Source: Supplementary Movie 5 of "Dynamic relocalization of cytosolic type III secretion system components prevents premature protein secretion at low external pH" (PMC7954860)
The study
The authors change the external pH around live Yersinia enterocolitica, a gut pathogen, and test what this does to the components and activity of its type III secretion injectisome, the machine that delivers proteins into host cells.

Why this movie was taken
It follows one cytosolic injectisome component, SctQ, over time after a buffer change. SctQ is fused to EGFP and expressed at native level; the signal shows where SctQ is in the cell. SctQ can be bound to injectisomes or diffuse freely in the cytosol. Bacteria are attached to a glass cover slip in a flow cell and imaged by TIRF microscopy, and the buffer is switched from pH 4 to pH 7; the label in the frame gives the pH. Left: transmitted light (grey) with EGFP-SctQ (yellow). Right: fluorescence of a single bacterium in a red-hot colour scale. One picture every 10 s for 10 min. Scale bar 2 µm.

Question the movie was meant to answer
Does the distribution of EGFP-SctQ in the cells change after the pH switch and, if so, how and how fast?

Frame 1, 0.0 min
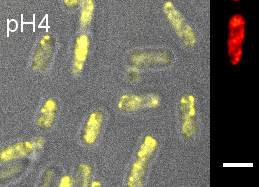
Yersinia enterocolitica builds injectisomes across its two membranes, each with a needle outside and a set of cytosolic proteins at its inner face. SctQ belongs to that cytosolic set: with SctK, SctL and the ATPase SctN it forms the sorting platform, which is thought to select export cargo and hand it to the export gate. Earlier work in Yersinia showed that SctQ exchanges between injectisomes and a free cytosolic pool [PMC4295842], so its distribution can report on the state of the machine. Bound EGFP-SctQ should appear as membrane spots, and free EGFP-SctQ as a haze filling the cell. The switch from pH 4 to pH 7 probes whether the cytosolic components respond when acidity, such as a gut pathogen meets in the stomach, is lifted.

At pH 4, much of the SctQ appears unbound: EGFP-SctQ fills most of the rods, and the bacterium shown alone has a mottled signal throughout, without clearly separated spots. The population is mixed, however. One rod carries three bright patches, one on each side of a pole and one farther along a flank, and a few others keep a patch at a pole; these could be SctQ still on injectisomes or local clusters of protein. Brightness differs widely between cells, perhaps partly because they lie at different distances within the thin TIRF field, and EGFP itself shines less when the cytosol is acidic.

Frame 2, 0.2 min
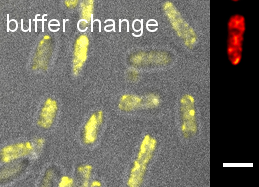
The buffer exchange has just begun, and SctQ has not visibly returned to the injectisomes. EGFP-SctQ still fills most of the rods as a mottled haze, and the bacterium shown alone has no set of distinct membrane spots, though one pole is slightly brighter. The pH at the cells is uncertain during the exchange and may still be 4, so this frame is best read as a starting point.

The bright patches do not all behave alike. A few keep their place, such as the polar patch in one dim cell, and the flank spot and stronger polar spot of the three-patch rod, as expected for SctQ held at fixed sites. Others fade or shift within these 10 s, including that rod's second polar patch and the one at the end of the constricted cell. Those are probably fluctuations of mobile protein or noise rather than fully loaded machines, so the bound fraction at pH 4 may be smaller than the patches suggested.

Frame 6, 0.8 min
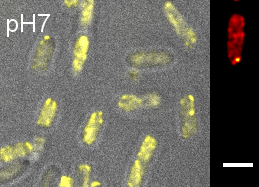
SctQ has not yet clearly begun to return to the membrane, although the medium is labelled pH 7 by the end. EGFP-SctQ instead dims, slightly in the brightest rods and by about a quarter in the bacterium shown alone and the three-patch rod. Bleaching contributes, and a cytosol still exposed to acid could weaken EGFP; neutral medium may not yet have reached the bacteria. Haze still fills the rods, and the shifting patches in the brightest cell look like flicker.

The spots that catch the eye are mostly old sites standing out as the haze fades. The three-patch rod keeps its flank spot and stronger polar spot at nearly constant brightness, while its second polar patch weakens. The one candidate gain is in the bacterium shown alone, whose slightly brighter pole brightens, weakens and then sharpens into one compact spot; alone this could be fluctuation at a site where some SctQ remained bound. When acidity is lifted, the periplasmic side of the injectisome should feel it first, because in E. coli the periplasm takes on the external pH while the cytosol is buffered [PMC4694651].

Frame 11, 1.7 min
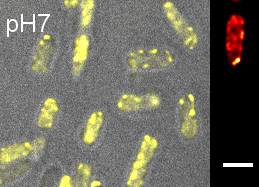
SctQ now starts to return to the membrane, and nearly all cells turn together. EGFP-SctQ keeps dimming to about 1.3 min; then from 1.5 to 1.7 min the signal rises across the field, about 50 s after the pH 7 label appears. This shared onset suggests that neutral medium reached all the bacteria at about this time.

The clearest case is a dim, evenly hazy rod. Its edge begins to brighten at 1.5 min, and by 1.7 min a ring of peripheral spots stands out, while its interior drops by about a fifth, as expected if free SctQ is captured from the cytosol. The cell outlines do not change at this step, so a focus shift is an unlikely cause. Free SctQ can cross a cell within seconds, so capture this quick is plausible, most likely onto injectisomes whose anchors outlasted the acid rather than newly built machines.

Other cells build on existing sites. The three-patch rod's weak second polar patch brightens again at its old place, spots firm up along the edge of one half of the constricted cell, and the bacterium shown alone gains flank spots as its polar spot strengthens sharply. The brightest rods still hold much haze.

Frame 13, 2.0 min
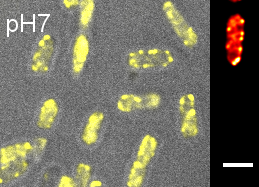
SctQ is now collecting at many membrane sites per cell, as expected if the cytosolic pool is refilling injectisomes spread around the envelope. In most cells roughly half of the spot gain is already reached by about 1.8 min. The bacterium shown alone had one dominant polar spot and a flank patch; by 2.0 min it shows compact spots along both flanks. The rod with two spots at one pole gains others along its side and at the opposite pole, and a nearly dark cell lying against a brighter neighbour fills with spots. The ring seen at 1.7 min brightens at the same positions and now looks close to complete.

The whole-cell signal rises as well: by about half in these 20 s in the bacterium shown alone, interior included, and also in the half of the constricted cell that forms no clear spots. Binding alone would only move SctQ around, and new synthesis is too slow, so EGFP probably regains brightness as the cytosol loses its acidity. That rise hides any depletion of free SctQ. Progress is uneven: the slanted rod gains haze along with spots, one half of the constricted cell stays diffuse, and the brightest rods approach the display's upper limit, which can mask spots.

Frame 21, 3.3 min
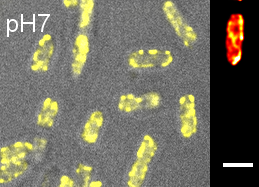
SctQ keeps moving onto injectisomes, but the fast phase is ending: most cells reach nearly their full spot pattern between 2.0 and 2.8 min. The rod with paired polar spots fills in along its flanks and far pole, and the overlapping pair of cells, one of them dark at the start, holds many separate spots across the face near the glass. The two short, brightest rods show patches along their edges more often, though much of their signal sits near the display limit, so how much of their haze has bound is unclear.

EGFP-SctQ also gets brighter overall, in most cells peaking between about 2.3 and 3.3 min; the bacterium shown alone is then almost three times as bright as at its dimmest. Recovery of EGFP from acid probably supplies much of this, so spot brightness overstates the amount of SctQ gained; the rise of spots relative to the interior is the safer sign of binding. The ringed cell keeps its spots in place, as expected for SctQ docked on envelope-anchored machines, and the bacterium shown alone holds its polar cluster while its flank spots fluctuate. One half of the constricted cell brightens but remains diffuse, perhaps because it lies farther from the glass.

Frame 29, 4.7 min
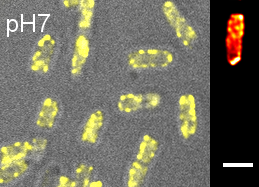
SctQ binding now looks close to steady: the sites filled earlier stay filled, and few new ones appear. The ringed cell keeps its spots at the same positions, with the signal between them sometimes joining into streaks and separating again, as expected for close sites near the resolution limit. The bacterium shown alone holds its polar cluster, but its flank spots come and go without a net gain.

The patterns that still sharpen do so mainly because the haze fades. EGFP-SctQ has stopped rising and declines slowly in several cells, probably by bleaching. In one half of the constricted cell this leaves an edge ring of spots, already formed, around a dimmer centre, and in the long, pinching rod more discrete spots stand out along the sides. Some late binding may add to this. A fast rise followed by a near plateau fits rebinding limited by a falling number of empty injectisomes or a shrinking free pool.

The dim centre in one of the short, bright rods comes and goes, so it shows no lasting change. The other half of the constricted cell is still mostly diffuse.

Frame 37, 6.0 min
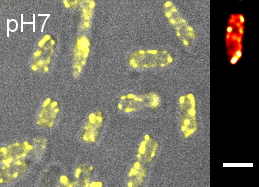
SctQ seems to have reached a near-steady distribution, with binding to injectisomes roughly balanced by release. The ringed cell keeps its peripheral spots at largely the same sites, and the bacterium shown alone holds its polar cluster throughout. Fixed spots need not mean fixed molecules: photobleaching work in Yersinia found that half of the bound SctQ is replaced from the cytosolic pool in about 1 min when injectisomes secrete and about 2 min when they do not [PMC4295842]. Many subunits could therefore have been replaced here without changing the pattern.

The remaining gains are small. The slanted rod and the rod with paired polar spots show more separate spots with a dimmer body between them by 6.0 min, which could be late binding or bleaching of EGFP-SctQ, since the signal is now falling slowly in most cells. In the bacterium shown alone, flank spots still appear and vanish and dim interior patches come and go, while its total signal drops by about a tenth. One half of the constricted cell remains diffuse, so the response is not visible everywhere.

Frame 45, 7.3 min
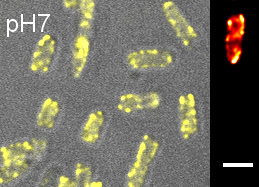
SctQ stays close to its steady distribution, with most injectisome sites apparently refilled and no clear further gain. The ringed cell keeps its peripheral spots at nearly the same positions while they dim, and the rod with paired polar spots holds rows of spots along its flanks. All cells lose signal slowly and their outlines begin to soften, so bleaching and a gradual focus drift explain the dimming more easily than release, because the sites themselves remain. The persisting haze does not mean incomplete recovery: in other work on Yersinia at neutral pH, a free SctQ pool coexists with working injectisomes and exchanges with them [PMC4295842].

The bacterium shown alone keeps its polar cluster, and a spot near its opposite pole becomes more regular, while its other flank spots and dim interior patches still change from moment to moment; the dark band across it at 7.3 min is too brief to count as depletion. The diffuse half of the constricted cell briefly shows a brighter edge, but this comes and goes, so late binding there is unproven. Restored SctQ would probably permit secretion again, though export itself is not visible here.

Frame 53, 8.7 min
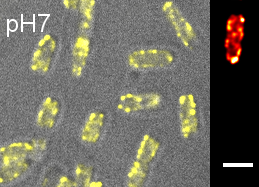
SctQ remains at its plateau: the injectisomes that regained it have kept it for several minutes, with no sign of renewed release at pH 7. The rod with paired polar spots holds them and a row along one flank, and the ringed cell keeps its peripheral sites as its signal weakens slightly, probably from bleaching and slow focus drift. No cell clearly adds a lasting new set of sites, so this interval gives no evidence of fresh injectisome assembly.

In the bacterium shown alone, the polar cluster opens into an arc of smaller spots around 8.0–8.5 min, then looks compact again at 8.7 min. It probably contains several neighbouring machines that are barely resolved; cryo-tomography of Y. enterocolitica found that one fluorescent spot can hold two or three injectisomes about 100 nm apart [PMC6324820]. A spot near its opposite pole recurs at the same place, as expected for a fixed site varying in brightness. Its interior haze has faded somewhat more than its flanks, which could mean a little further capture of free SctQ, but focus drift could give the same result. Half of the constricted cell is still diffuse, which shows either unbound SctQ or poor focus.

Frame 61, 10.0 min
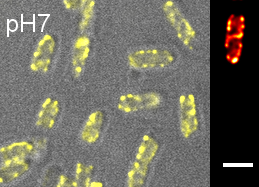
SctQ stays at its plateau to the end: injectisome sites refilled in the first minutes at pH 7 remain occupied, with no lasting gain or loss. The rod with paired polar spots keeps them, and its flank spots fuse into a streak and separate again, as expected for close, fixed machines near the resolution limit. The ringed cell keeps its peripheral sites. All cells continue to dim through bleaching and slow focus drift.

The bacterium shown alone keeps its polar cluster and the spot near its opposite pole. A band of SctQ across its body, seen intermittently at similar places earlier, recurs at 8.8 and about 9.3 min and is strongest at 10.0 min. It could be injectisomes on the glass-facing membrane or, more speculatively, near a future division site; flicker is also possible. Single dark patches inside it are brief, but its average interior signal has fallen by about a third since the peak, slightly more than its flanks, which fits a little further capture of free SctQ, bleaching or focus drift.

Overall, SctQ shifts from largely diffuse to membrane-bound, starting at about 1.5–1.7 min, half complete near 1.8 min and mostly complete by 2–3 min. This probably reflects reassembly on surviving injectisomes, although half of the constricted cell remains mostly diffuse.

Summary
SctQ is a cytosolic part of the Yersinia injectisome. In other work it exchanges between machines anchored in the envelope and a free pool [PMC4295842]. Here EGFP-SctQ shifts from mostly diffuse to largely membrane-bound after acid is lifted. At pH 4 (0.0 min) it fills most rods, although a few polar and side patches persist. The signal dims until about 1.3 min; then nearly all cells respond together from 1.5–1.7 min, about 50 s after the pH 7 label appears. Peripheral spots are half formed near 1.8 min and mostly complete by 2–3 min. In one rod the interior dips as its ring of spots forms, the most direct sign of capture from the free pool. Whole-cell brightness also rises, almost threefold in the bacterium shown alone, probably because EGFP recovers as the cytosol loses acidity. Spots then keep their places to 10.0 min while the signal slowly fades and some haze remains. The speed and fixed positions suggest SctQ rebinds to anchors that survived the acid, rather than to newly built machines. Other work reports that the inner-ring protein SctD partly leaves the injectisome at low pH, and that the cytosolic parts detach as a result [PMC12603124]; SctD may therefore have to return first. This movie shows neither SctD nor secretion.

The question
Yes: EGFP-SctQ moves from a mainly diffuse distribution into membrane spots, beginning at 1.5–1.7 min and mostly complete by 2–3 min; compare 1.3, 1.7, 2.0 and 3.3 min. The shared start suggests that all cells met neutral buffer then, so once it arrives the change probably takes about a minute. Cell outlines do not change at 1.7 min, so a focus shift is not the cause; slow focus drift appears only in the last minutes. Limits remain: the exact arrival of neutral buffer is unknown, EGFP recovery inflates spot brightness, the brightest rods are near the display limit, and there is no second marker to identify the spots as injectisomes. This movie has no frames before acid, but a companion movie of the opposite switch shows EGFP-SctQ spots dissolving into haze over about two minutes, which supports calling this a return. Another, with EGFP-SctK, shows loss and return repeating in the same cells.

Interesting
First, the faint spot pattern at pH 4 already resembles the later one in most cells, though not in the ringed rod. The rod with paired polar spots carries two of its later sites at steady brightness from 0.0 min. Some machines may hold SctQ through acid, or clusters may stay local. Moderately sure of the persistence, unsure of its cause; label a stable ring protein such as SctC together with SctQ and photobleach at pH 4.

Second, the ringed rod goes from no visible sites to a nearly complete ring in about 30 s as its interior dips. Its machines may have been emptied fully and refilled together. Moderately sure, in one cell; image SctD and SctQ in two colours at 1–2 s intervals to see which returns first.

Third, the two halves of the constricted cell differ: both brighten, but one gains a ring of spots while the other stays mostly diffuse. Future daughters could carry different numbers of injectisomes, but tilt away from the glass is at least as likely. Low confidence; use three-dimensional imaging with a membrane-ring marker.

